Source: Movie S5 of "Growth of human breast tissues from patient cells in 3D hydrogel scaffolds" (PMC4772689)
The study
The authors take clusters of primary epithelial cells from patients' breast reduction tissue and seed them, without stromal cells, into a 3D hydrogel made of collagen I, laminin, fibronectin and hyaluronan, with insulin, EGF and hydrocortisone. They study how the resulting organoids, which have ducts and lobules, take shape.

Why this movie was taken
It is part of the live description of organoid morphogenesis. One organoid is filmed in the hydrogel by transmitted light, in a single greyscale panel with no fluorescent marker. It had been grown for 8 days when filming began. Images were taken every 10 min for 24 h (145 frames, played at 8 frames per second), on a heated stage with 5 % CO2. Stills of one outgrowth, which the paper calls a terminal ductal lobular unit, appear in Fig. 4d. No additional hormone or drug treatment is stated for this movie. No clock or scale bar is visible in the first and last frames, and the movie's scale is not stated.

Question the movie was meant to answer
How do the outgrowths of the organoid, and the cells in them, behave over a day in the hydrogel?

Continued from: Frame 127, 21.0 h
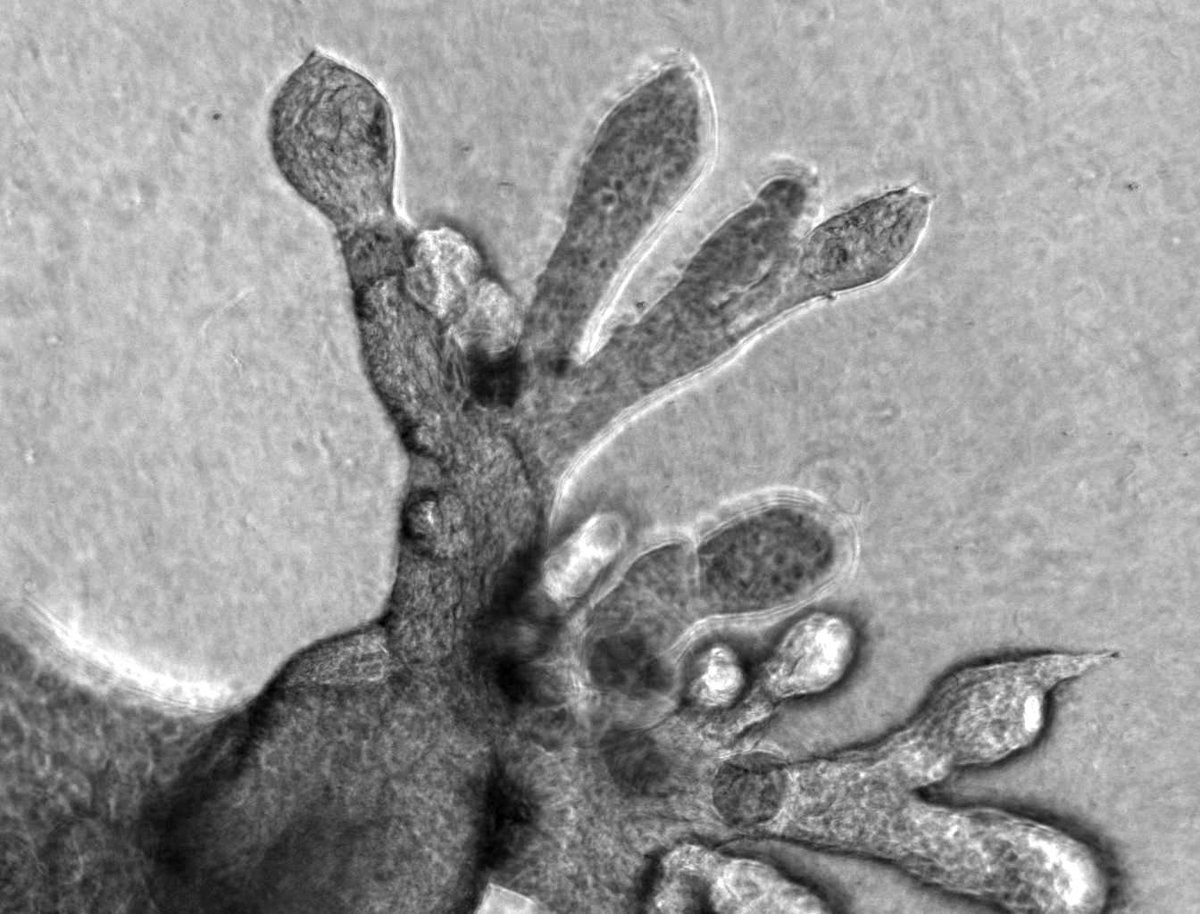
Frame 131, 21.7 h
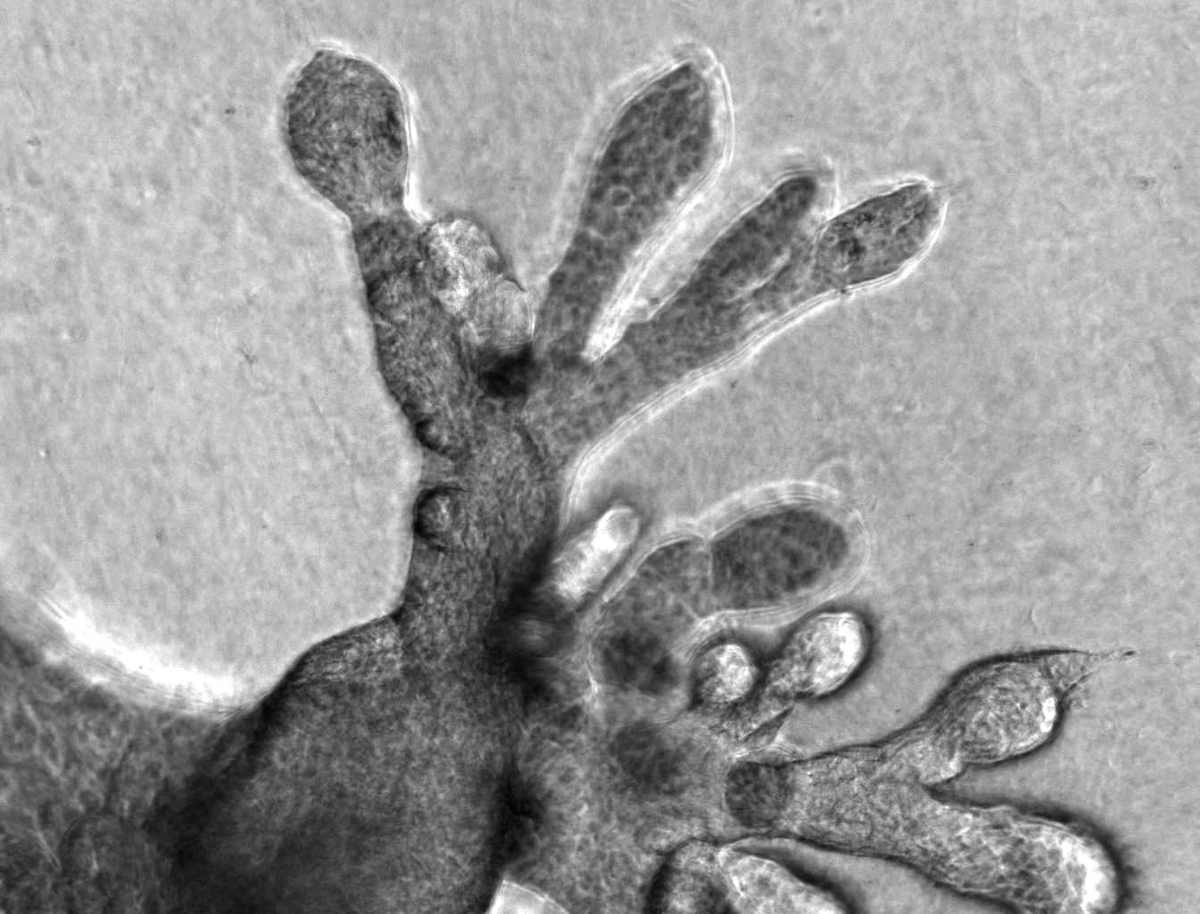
The far lower branch's tip stays in contact with the tiny body in the gel, but the tissue behind it looks different. By about 21.5 h the continuous beak gives way to a rounded bulb with a distinct front, and fine pale strands converge from it onto the same end point. Followers may have drawn back under junctional tension, leaving thin protrusions or strained collagen ahead. Because the focal plane is shifting, the strands could also be the finger's edges seen at another depth, so withdrawal is only a possibility.

On the trunk's flank, a pale notch stands out from about 21.3 h between the knob and a smaller bump nearer the branch point. The two may be separate buds or cell clumps, or a different depth of the duct edge.

The middle branch shows sharper cobbled outlines, consistent with packed cells. The softer leftmost and outer-fork points are probably mostly defocus, not reliable rounding. The leftmost bulb's dark flank inclusion remains in place. Main branch lengths do not change measurably over these 40 minutes.

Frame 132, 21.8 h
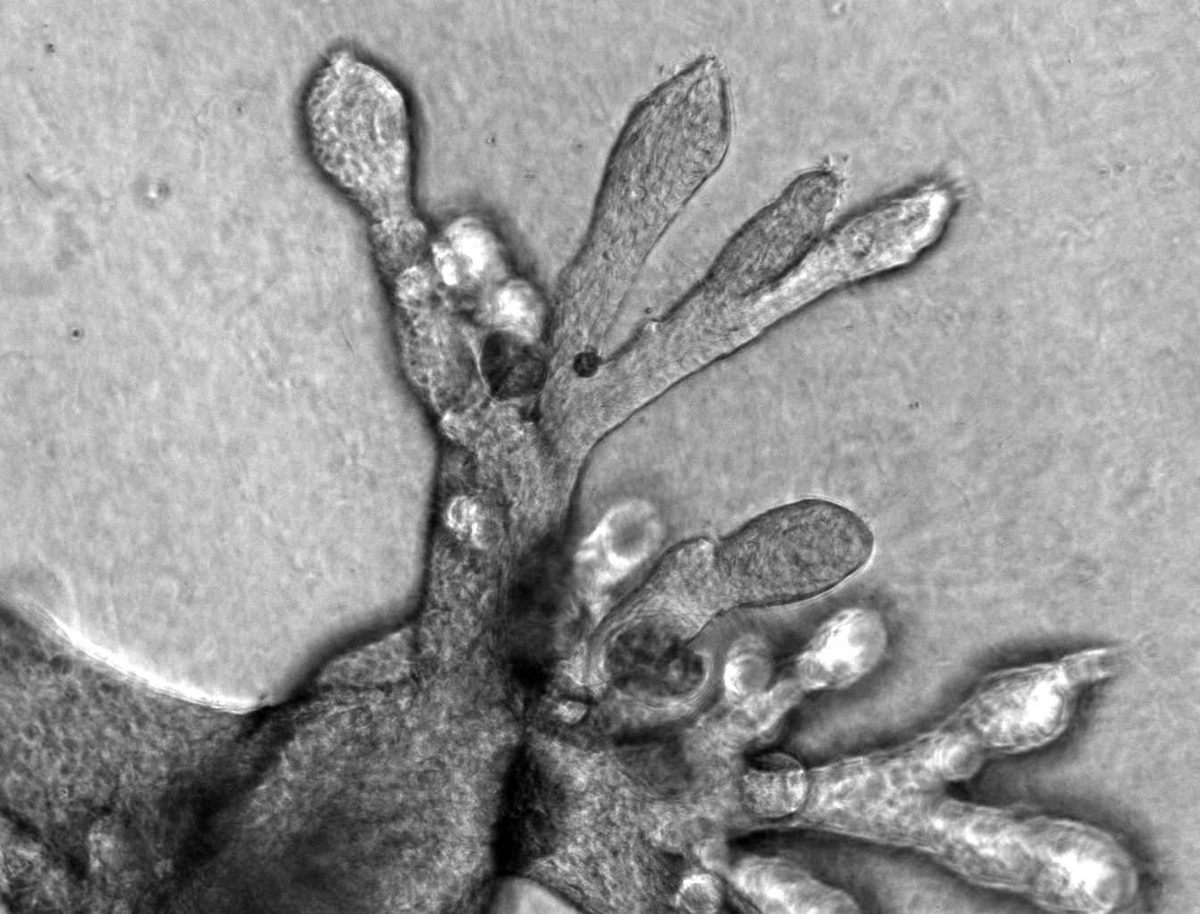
The epithelium has probably changed little in these 10 minutes: branches and gel change contrast together as the tissue shifts, so this is another refocus. The sharper view shows that the middle branch comes to an angular apex and the leftmost bulb keeps its nipple, so the softer ends just before were optical. A few cells at each end are probably still pulling on collagen.

The far lower branch extends a necked finger beyond its bulb, which makes a withdrawal of followers less likely. 

On the trunk's flank, a paired-lobed knob and a smaller bump remain apart, favouring separate cell clumps or buds, although the notch between them is no longer clear. The crotch sphere reappears in place, so it was not cleared; a shed or dying cell remains possible. In the middle branch, lengthwise texture replaces the cobbled outlines within one interval, too fast for cells to reorient and again consistent with layers at different depths.

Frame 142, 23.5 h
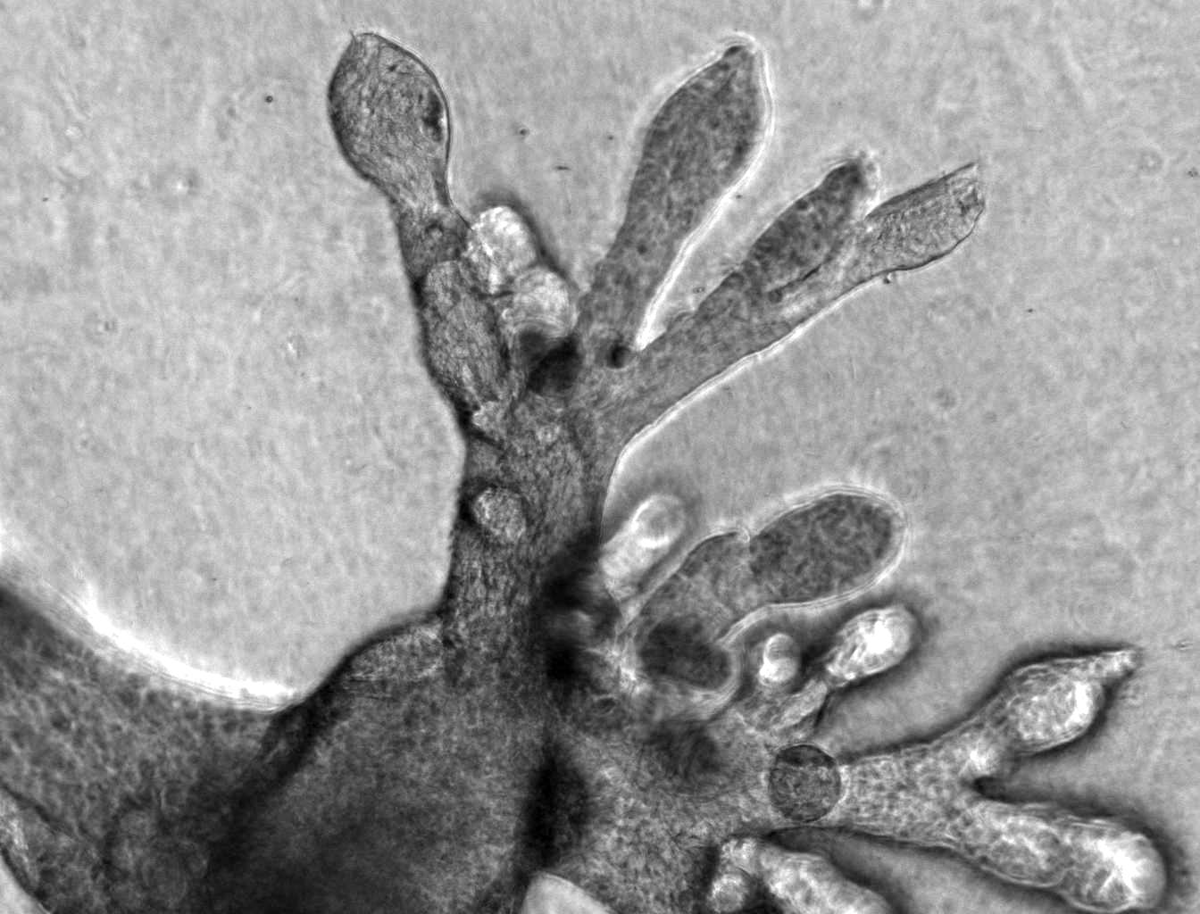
The epithelium ends the day still working at its tips. In the leftmost branch, the nipple broadens into an angular apex by about 22.7 h and gains a little ground, while the dark oval inclusion in its flank, present since about 16 h, sharpens again from 22.2 h and keeps its place. It is perhaps a dense or dying cell or a vacuole. Inside this bulb the texture now persists over 40 min about as well as in other branches, so its cells have either slowed or are being seen at a less mobile depth.

The far lower branch's finger no longer meets the tiny body in the gel; a gap has reopened between them by about 22.5 h. The leaders have probably let go and drawn back slightly, or the body has been displaced, although the changed focus may hide a fine thread. The fork's outer arm changes to a squared end with a sharp corner, probably where cells pull on collagen.

On the trunk, the paired-lobed knob becomes one rounded, cobbled profile, and a complete ring appears at the far lower branch's base. Both fit buds seen end-on, but the focal plane is shifting gradually. The crotch sphere stays fixed, so it is neither cleared nor migrating.

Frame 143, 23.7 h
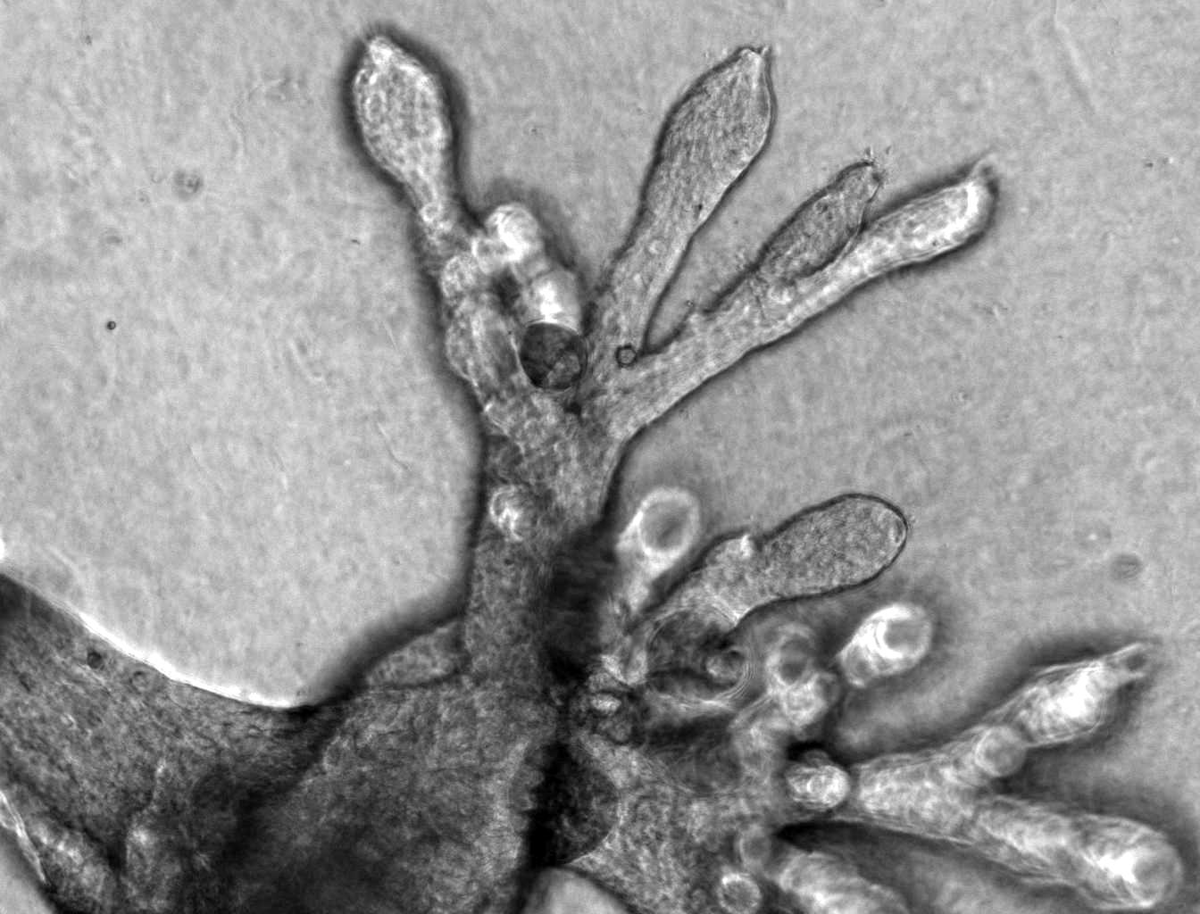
The epithelium has probably changed little in these 10 minutes: branches and gel change contrast together as the tissue shifts, so this is a refocus, and it mainly clarifies anatomy. At the branch point, the dark body resolves into a smooth, round profile with internal dividing lines, fitting a bud or small cyst of several cells seen end-on. My early suggestion that it was a mass of dense or dying cells is now less likely. The ring at the far lower branch's base does the reverse, losing its sharp outline for a bright glow, as expected of a rounded bud at another depth.

The crotch sphere becomes a thin-walled ring in the same place, so its earlier darkness was not evidence of death; a vesicle or rounded cell remains possible. The middle branch keeps its angular apex and small ring, while fine spikes stand at the fork's inner tip, probably protrusions or strained collagen. The leftmost inclusion is hidden, but its loss is not established.

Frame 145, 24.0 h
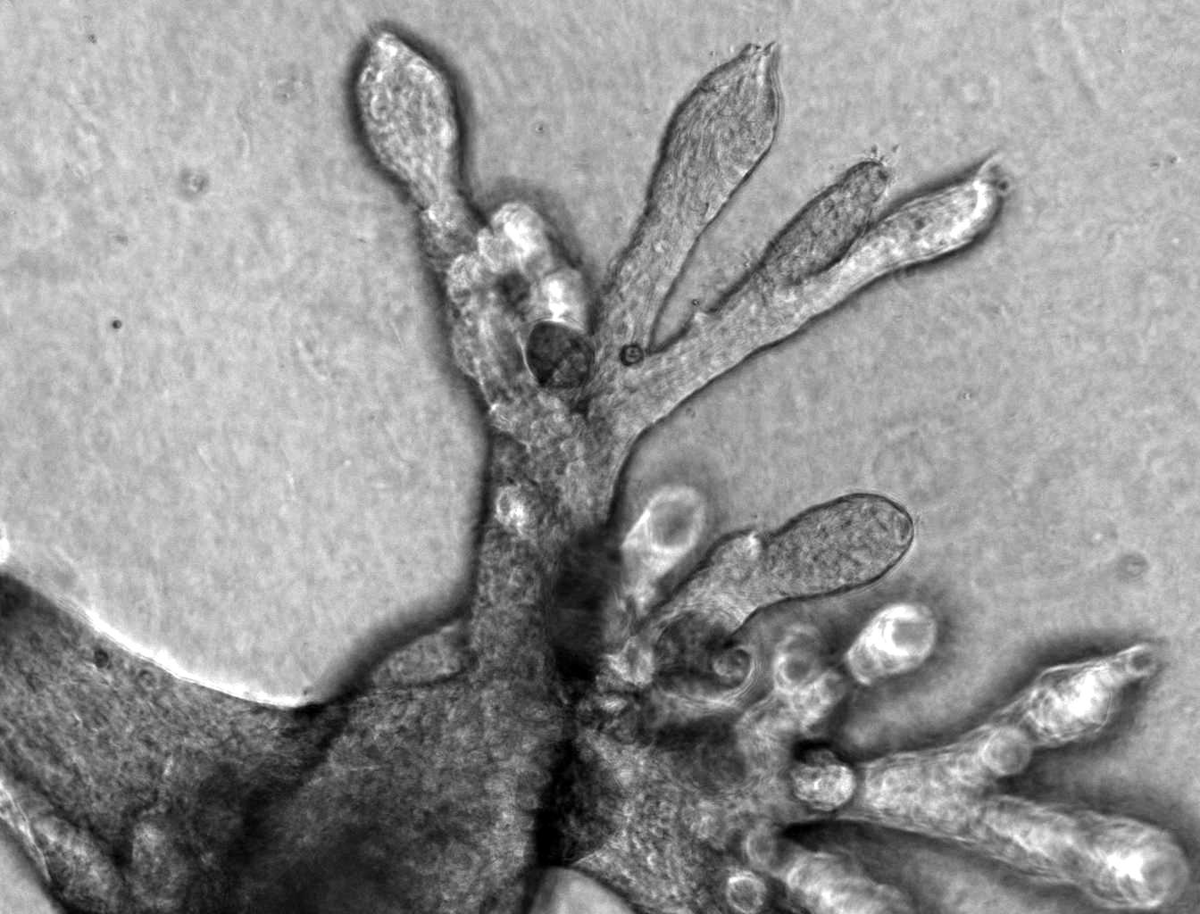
The epithelium ends the day with its architecture unchanged over these 20 minutes: once the drift shared with the gel specks is removed, no branch extends or retracts. The lumpy body at the branch point keeps the same internal dividing lines in the same orientation, so this cluster is not visibly rotating or rearranging on this timescale. The crotch sphere darkens again without moving, as expected from a focus shift, so its fate stays open.

The outer fork arm now shows fine spikes and small dots at its end, like its inner partner, probably protrusions, strained collagen or shed fragments. The far lower finger looks rounder at its end but gains no ground. Lengthwise texture sharpens in the middle branch, fitting cells aligned along its axis.

Over the day, cohesive branches reshaped their ends and also elongated, most of all the middle branch, which is almost a third longer from the branch point than at 0 h. Cells streamed along that branch early on and circulated in the leftmost bulb later, so movement inside outgrowths outpaced the advance of their tips. Division and lumen growth were not demonstrated.

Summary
This patient-derived epithelium kept a branched, cohesive tree for a day without seeded stroma, but its cells moved much more than its outlines did. From 0 to about 1.8 h, cells streamed tipward in the middle branch's stalk while its tip stood still and became a dome. By about 5 h a pale arched outgrowth beside the leftmost branch had shortened into the tissue. The branch point moved outward through the gel over the first 6 h, probably as the trunk lengthened.

From the branch point, the middle branch is almost a third longer at 24 h than at 0 h, with steps of about a tenth at 3-6 h and nearly a tenth at 15.3-18.2 h. The leftmost branch and outer fork arm gain about a tenth. The leftmost finger swelled into a necked bulb, inside which texture was replaced much faster than elsewhere, most clearly at 15.3-20 h. Focus drifted away steadily from about 9 to 15.2 h, so apparent fusions and shrinkage in that period were optical.

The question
Largely answered for outgrowths. They persist, lengthen slowly and unequally, swell at their ends and alternate between domes and points. One small outgrowth withdraws or tilts away. The far lower branch's leading finger advanced until it met a tiny body in the gel at about 20.8 h, then a gap reopened by 22.5 h.

Cell behaviour is partly answered. Axial streaming in the middle branch is clear early on. For the leftmost bulb, this movie shows rapid turnover with opposing streaks; the authors' companion clip of this same organoid (Movie S2, matching 15.3-23.8 h) labels it a rotating lobule and marks the outer fork tip and the far lower tip as leader cells. A single plane does not let me follow a full turn. Division, death and lumen growth were neither demonstrated nor excluded.

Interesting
1. Streaming without advance, then advance (0-6 h). Cells filled the middle branch's end before it lengthened. In other human breast organoids, outward streams jam at the tip, thicken it and reverse on average every 108 min (PMC10903482). The movement is fairly certain, jamming is a guess, and no clear reversal was seen. Label nuclei sparsely, track them along the axis, and inhibit myosin or matrix breakdown.

2. A bulb can circulate and pull at once. The leftmost end gains an angular apex from about 16.7 h while its texture turns over, yet a dark flank inclusion stays fixed. Perhaps an outer layer or a few anchored cells hold the matrix while inner cells rotate. Image keratin 14 and keratin 8/18 reporters in 3D to see which layer moves.

3. The gap between the leftmost branch and the separate tapered structure halves by 6 h and narrows to about a third by 15.3 h, with both ends moving into it. Both may be growing, or contracted collagen may draw them together; cells in such organoids can tense and permanently reorganise collagen (PMC8115695). The narrowing is fairly certain, its cause unknown. Embed beads, image in 3D, and cut the intervening gel to test for tension.

